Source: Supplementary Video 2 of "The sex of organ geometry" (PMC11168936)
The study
The authors use X-ray microCT scans of whole adult Drosophila melanogaster to measure the shape and arrangement of internal organs in males and females. They then ask what influences the shape of the gut, including its neighbouring organs and the trachea, the branching tubes that deliver oxygen to insect organs.

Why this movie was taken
It is a mechanical test of tracheal branches that span adjacent midgut loops. Guts were dissected from virgin adult females and mounted unstretched, lightly attached to a glass-bottom dish in saline. Trachea carry membrane-targeted GFP (btl>myr::GFP, shown in white). Single branches in the R2 to R4 midgut regions were cut with an ultraviolet laser and imaged on a spinning disk microscope. Two example guts play one after the other. The initial paused frame marks the laser target in red. A clock in seconds is printed in the last frame (305.5 secs); recordings lasted 30 s to 5 min after the cut. The caption gives the scale bar as 100 mm, presumably 100 µm.

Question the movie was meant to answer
Are these tracheal branches under mechanical tension, and does cutting one affect the branch itself or the gut loops around it?

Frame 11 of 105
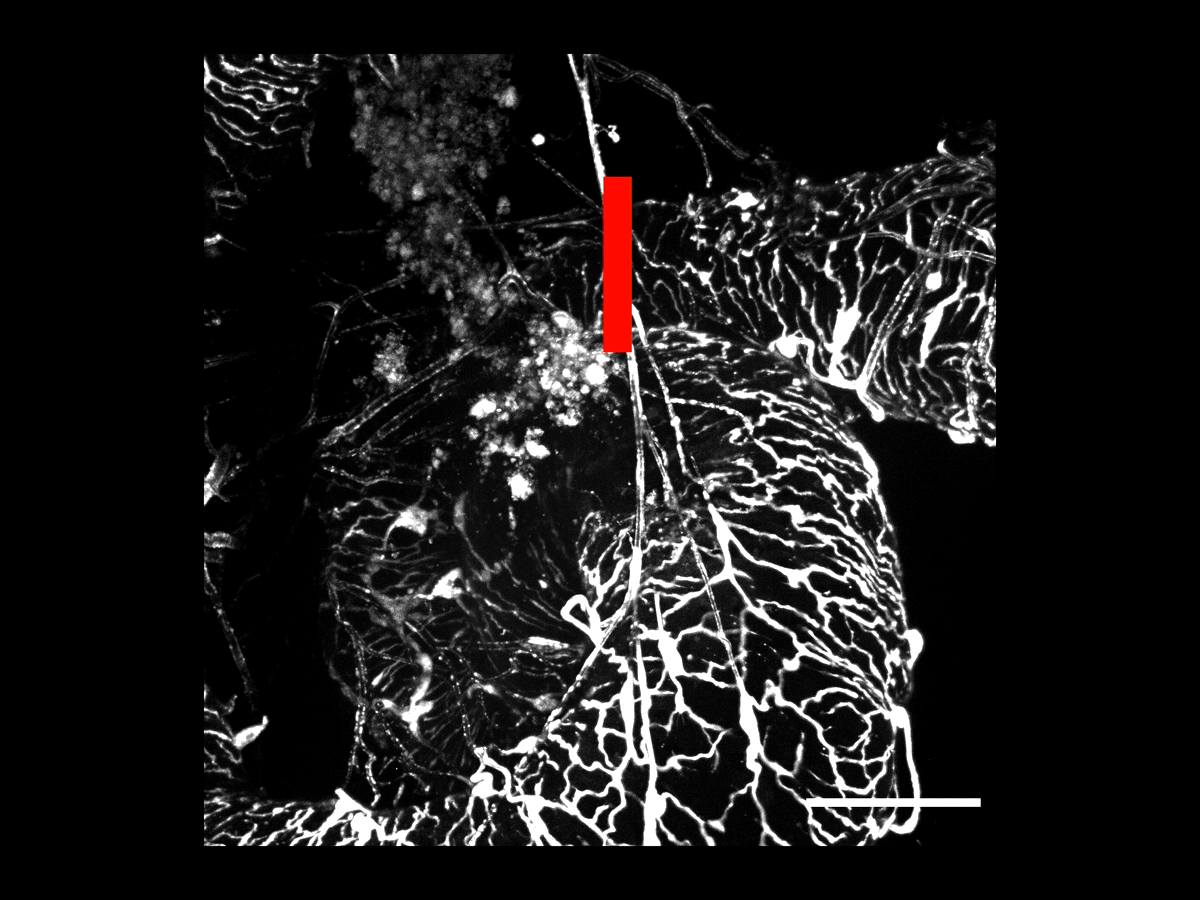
Tracheal cells supply oxygen to the loops of this dissected adult midgut, and membrane-targeted GFP outlines them. In insects generally, air travels through branching tubes lined with chitinous cuticle, then diffuses into tissue from the fine, blind-ended branches of terminal cells. Here, thicker trunks divide into dense meshes of fine branches that wrap the gut loops, so the unlabelled gut wall is visible mainly through its tracheal cover. Several longer branches leave the surface and cross between neighbouring loops. Some show paired bright edges along a dimmer core, as expected for membrane around a hollow tube. The granular clusters between loops are probably fat or other attached tissue, though the marker does not identify them.

Because these crossing branches are anchored at both ends, they could also act as tethers that hold loops together. The experiment will cut the long branch at the marked target. If it carries tension, its ends should spring apart; if it also holds the loops in place, the gut should shift.

For now the system is intact, before the cut. The targeted branch runs nearly straight, whereas many surface branches wind and curl. That is consistent with a taut tube, but straightness alone cannot prove tension, and a stiff, unloaded tube could look the same.

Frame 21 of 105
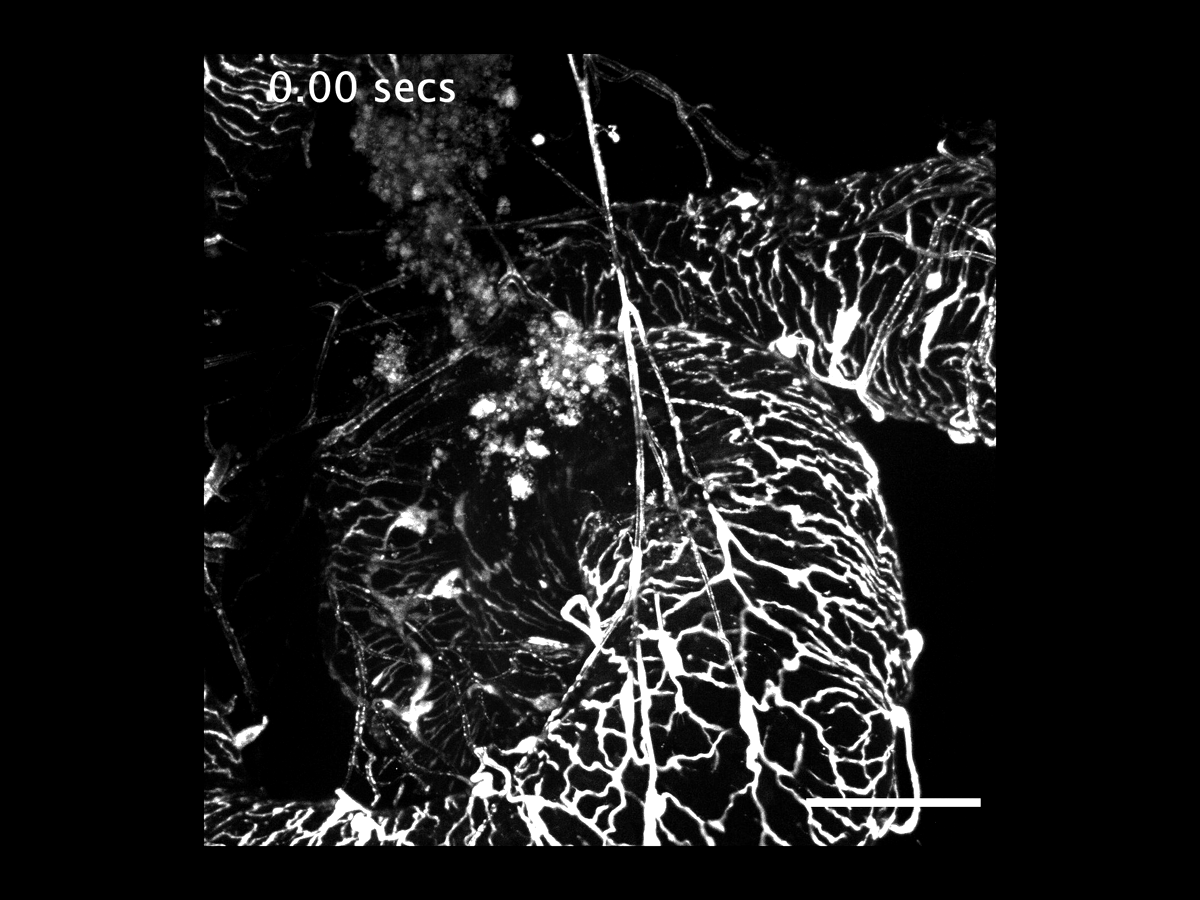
The tracheal branch is still intact at time zero, so any tension it carries is still balanced by its attachments. This is the same image as the paused one, so it cannot show whether the gut drifts or contracts before the cut. With the target marker gone, the trunk can be followed without a break through the cut zone. It forks there, at a bright thickening, into two main daughter branches that continue toward the lower loop. The thickening could be a tracheal cell body or simply overlapping membrane at the branch point; the membrane marker cannot tell which.

The fork matters mechanically. The trunk's line falls between those of its two daughters, as expected if they share a pull, although growth alone could produce the same Y shape. The roughly 100 µm long target spans the fork itself, so the cut should release the trunk and probably both daughters, and any gap much longer than the target would have to come from recoil. The positions of the gut and neighbouring branches here are the reference for judging that recoil.

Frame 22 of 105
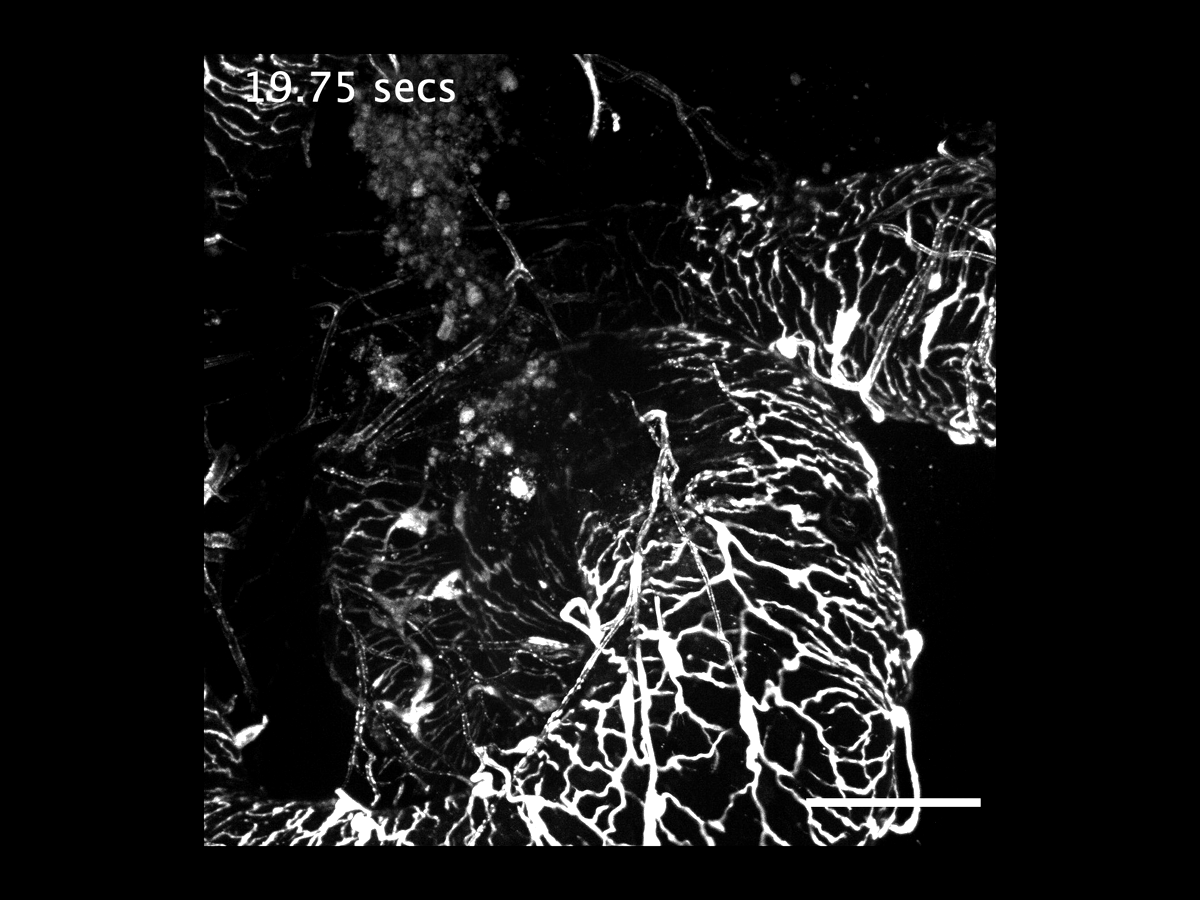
The cut releases tension stored in the tracheal branch, and its ends spring apart. By 19.75 s they lie roughly 160 µm apart, taking the scale bar as 100 µm. The laser target accounts for about 100 µm of that, including the fork, so recoil is the remaining distance: the upper stump ends roughly 20 µm beyond the target, toward its attachment past the upper loop, and the lower one roughly 35 µm beyond it. The lower stump, mainly what is left of the inner daughter, has buckled into a hooked, slack tip, which removal of tissue alone would not do. The outer daughter no longer spans the gap and appears curled against the lower loop. A fine side branch running from near these daughters to a neighbouring tracheal cell has also come free and swung away, so the tension was shared among several branches.

This is probably passive elastic recoil of the tube's wall, perhaps mainly its cuticle. Initial recoil speed scales with prior tension in laser-cut tissue (PMC10366990), but here it is unresolved because release happened between frames.

The tracheal cells on both loops hold their positions, generally to within about 1 µm, so this tether's tension has not visibly been holding the loops in place. Dimming of the nearby mesh and granular tissue could be laser damage, bleaching or a slight focus shift.

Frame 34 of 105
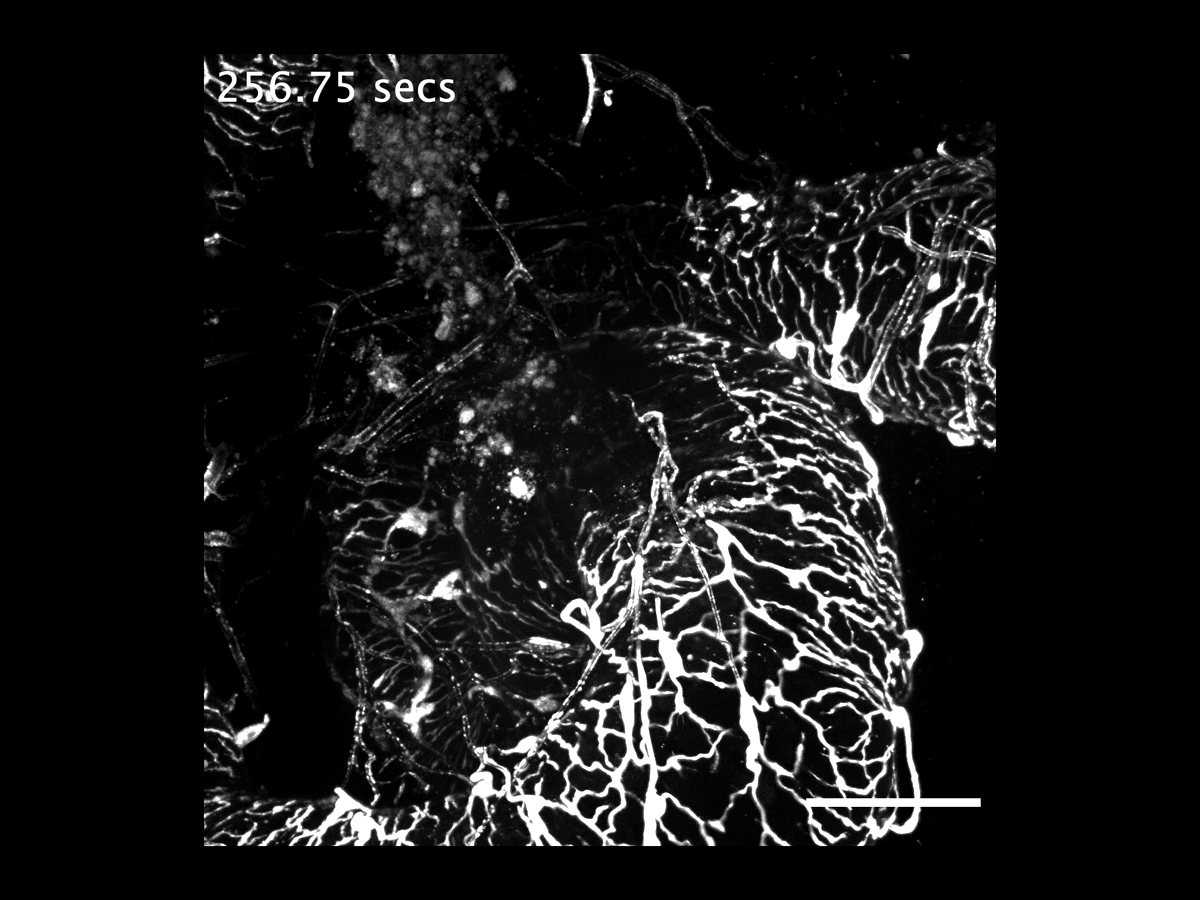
The cut tracheal branch settles slowly after its fast release. From 19.75 to 59.25 s the upper stump swings sideways by a few micrometres, as a loose end might in saline. It also slides back toward its attachment, by roughly 8 µm along its length by 256.75 s. This withdrawal is fastest in the first minute or so and fades to almost nothing by the end. The visible part of the stump keeps about the same length, so the give lies farther back, beyond the field. The lower stump keeps its hooked tip and moves by only about 1 µm. A large quick release with a small, fading tail fits passive viscoelastic recoil better than active contraction of the tracheal cells, although a tilt of the loose end could contribute. The stumps neither regrow nor rejoin, which is unsurprising over four minutes.

The gut loops still hold their outlines, and the tracheal cells followed on both loops move less than 0.3 µm, so even a slow, viscous shift of the wall is absent here. This one tether's force is probably small beside the stiffness of the gut wall and the pull of the remaining branches. Attachment to the dish could also mask movement.

A round object that appears over the lower loop with the cut shrinks and is gone by 79 s, probably a dissolving gas bubble rather than a gut response.

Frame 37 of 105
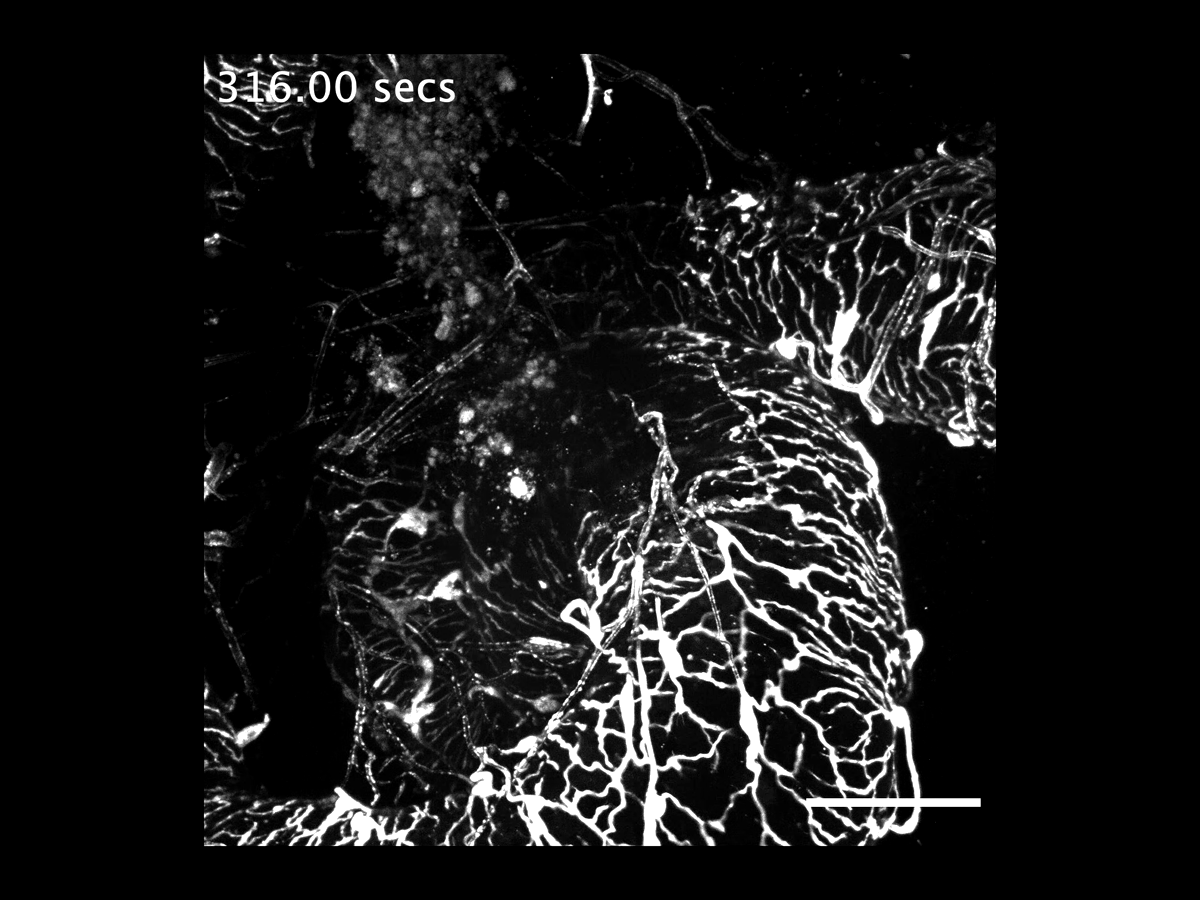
The cut tracheal branch has joined the gut around it at mechanical rest: from 256.75 to 316.00 s, both stumps keep their positions and shapes. The upper stump's slow slide toward its attachment has faded out and its free tip is still. The lower stump stays hooked on its daughter branches, so neither further retraction nor re-tensioning is apparent five minutes after release.

The intact branches between loops have not gone slack or changed course, and the surface tracheal cells keep their spacing. This extends the earlier finding that losing one tether does not visibly displace these loops, at least in a dissected gut lightly attached to glass. The gut's visceral muscle also causes no lasting change in loop shape, though contractions shorter than the roughly 20 s between frames could be missed. Any slower remodelling, by growth or cell rearrangement, would probably need far longer than this recording.

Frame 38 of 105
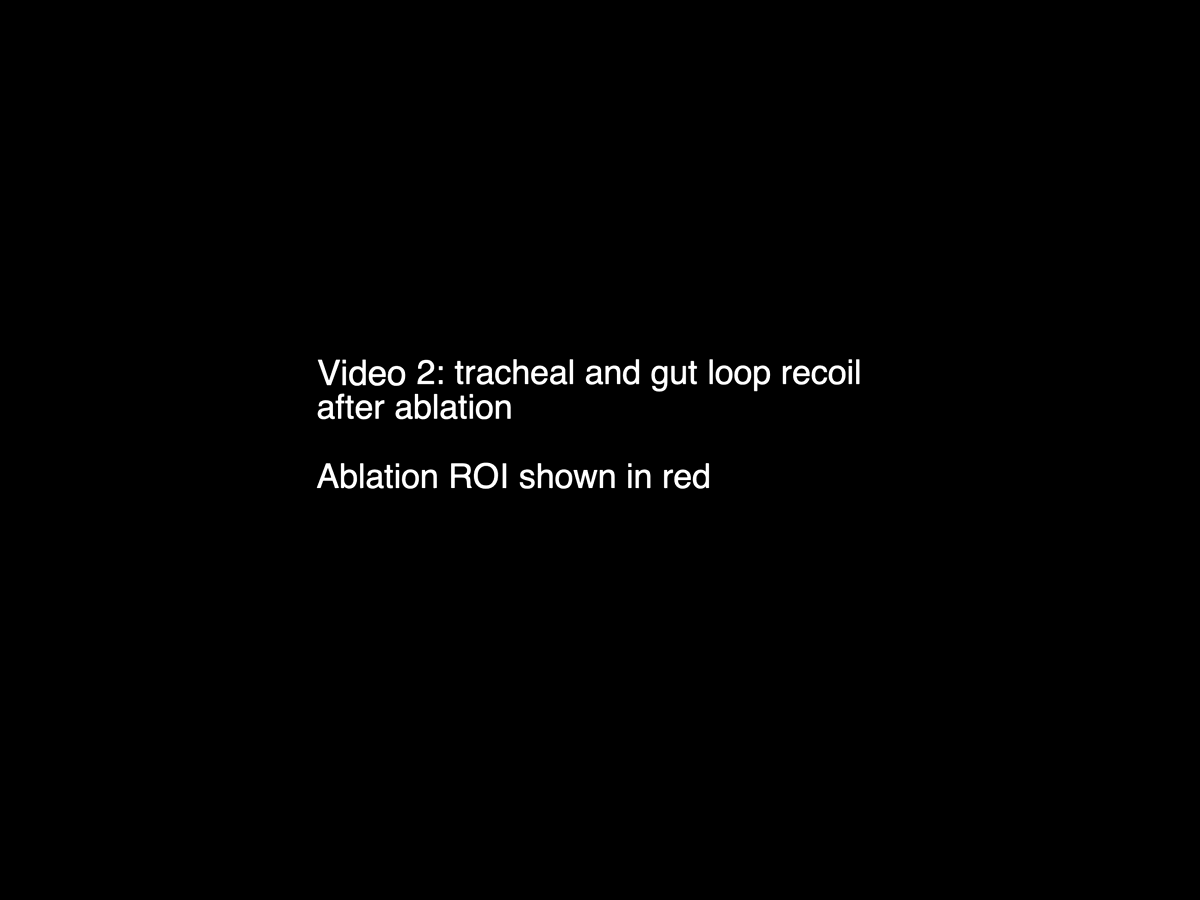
No tissue is visible here: a title card ends the first gut's recording and introduces the second example, so the disappearance of the tracheal cells is an edit rather than a response to the cut. The first gut leaves a split answer. Its crossing branch carried tension, since both stumps sprang apart and stayed apart, but the loops it joined did not visibly move.

The card names "tracheal and gut loop recoil", so the authors expect some cuts to move the gut as well. Whether a loop shifts probably depends on how much of the load between loops that branch carries, compared with the stiffness of the gut wall, the remaining branches and the attachment to the dish. If the next gut's loops move apart as its branch recoils, that would show that a single tracheal tether can help hold loops together. The first gut's stillness would then reflect local conditions rather than a general rule.

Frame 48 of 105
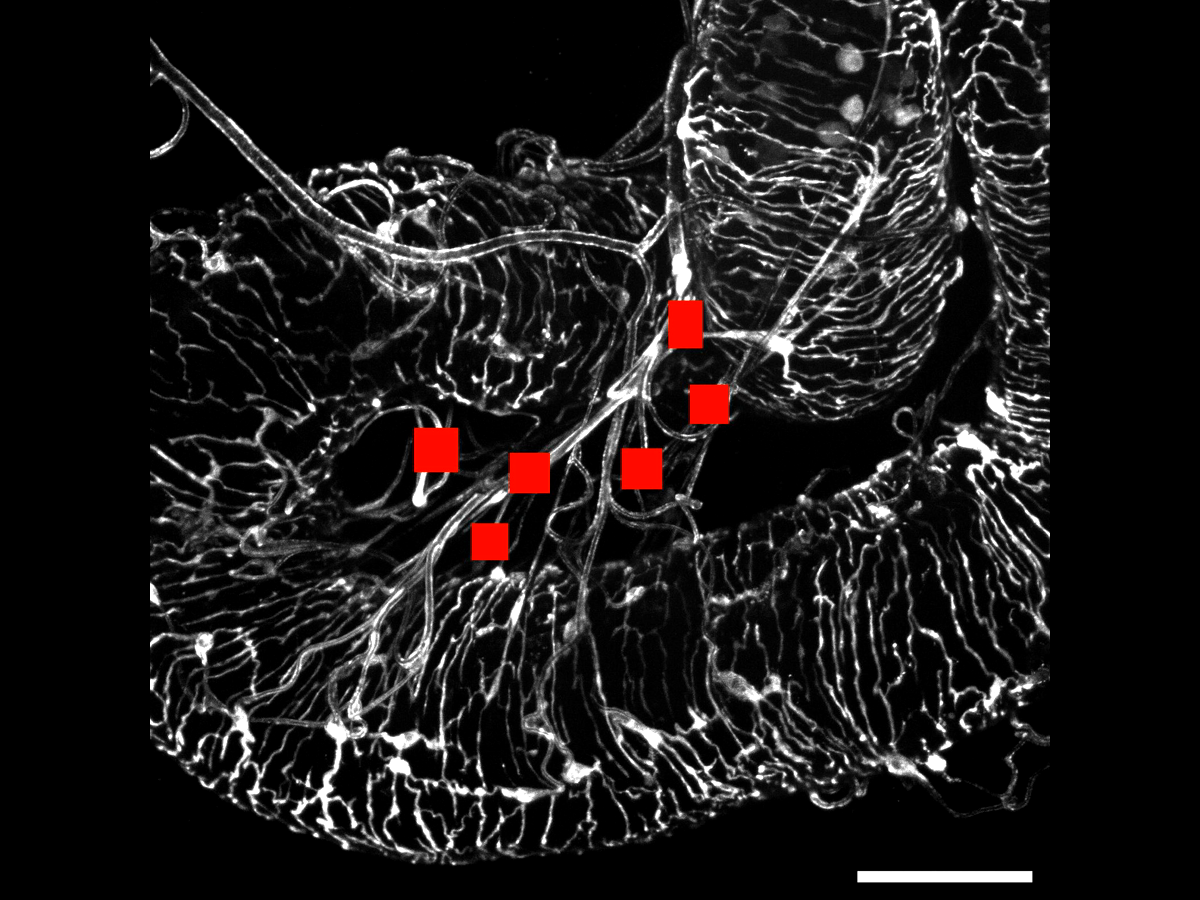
The second gut is shown before its cut, and here many tracheal branches share the job of linking loops. A bundle of tubes runs nearly straight from beside the bend of one loop, crosses the gap and fans out over the facing loop. Branches beside it curve or coil, so they probably carry little load unless the loops separate. On the gut wall, fine branches run mostly around the circumference, probably alongside the unlabelled circular muscle.

Six sites are marked, including the bundle and several neighbouring branches, so this tests the group rather than one tether. That matters because in the first gut the remaining branches could have held the loops in place; cutting most of the links should reveal any load they share. A few tubes near the targets already fold back or end bluntly, perhaps from dissection or earlier cuts, so not every loose end seen later will be evidence of recoil.

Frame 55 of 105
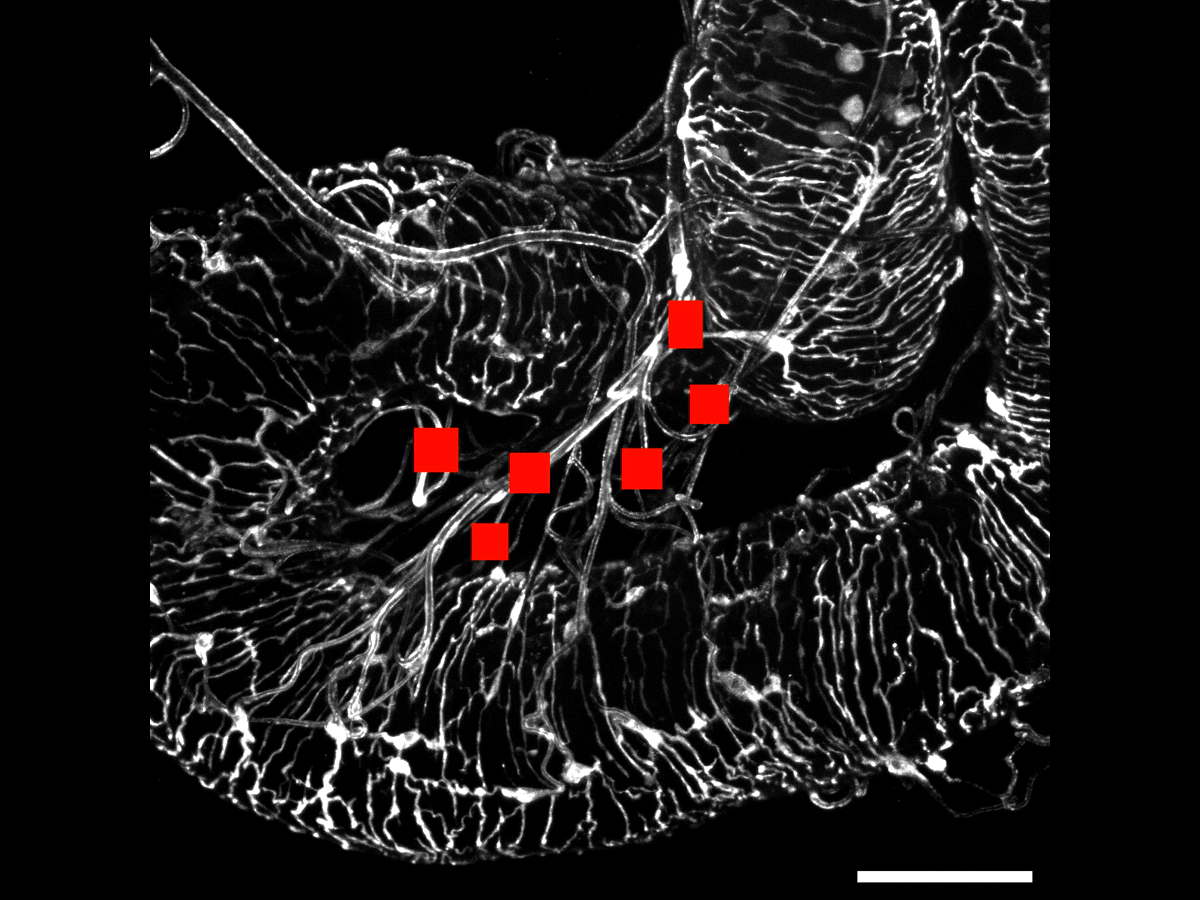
The tracheal branches and gut loops show no change here, because this is still the paused image marking the targets before the cut. The stillness therefore says nothing about whether the gut is at rest or contracting, and the baseline has to come from live frames.

The held view does show how a pull could reach the gut wall. On the loop beside the uppermost target, a bright, star-shaped body, probably a tracheal terminal cell, joins a short, straight branch leading toward that target, while fine branches spread from it across the loop. Such a cell could pass tension from the branch into the wall through its many attachments. If so, cutting the branch should let this cell and the surrounding mesh move away from the cut together. If only the branch is under tension, its stump should recoil while the mesh stays in place.

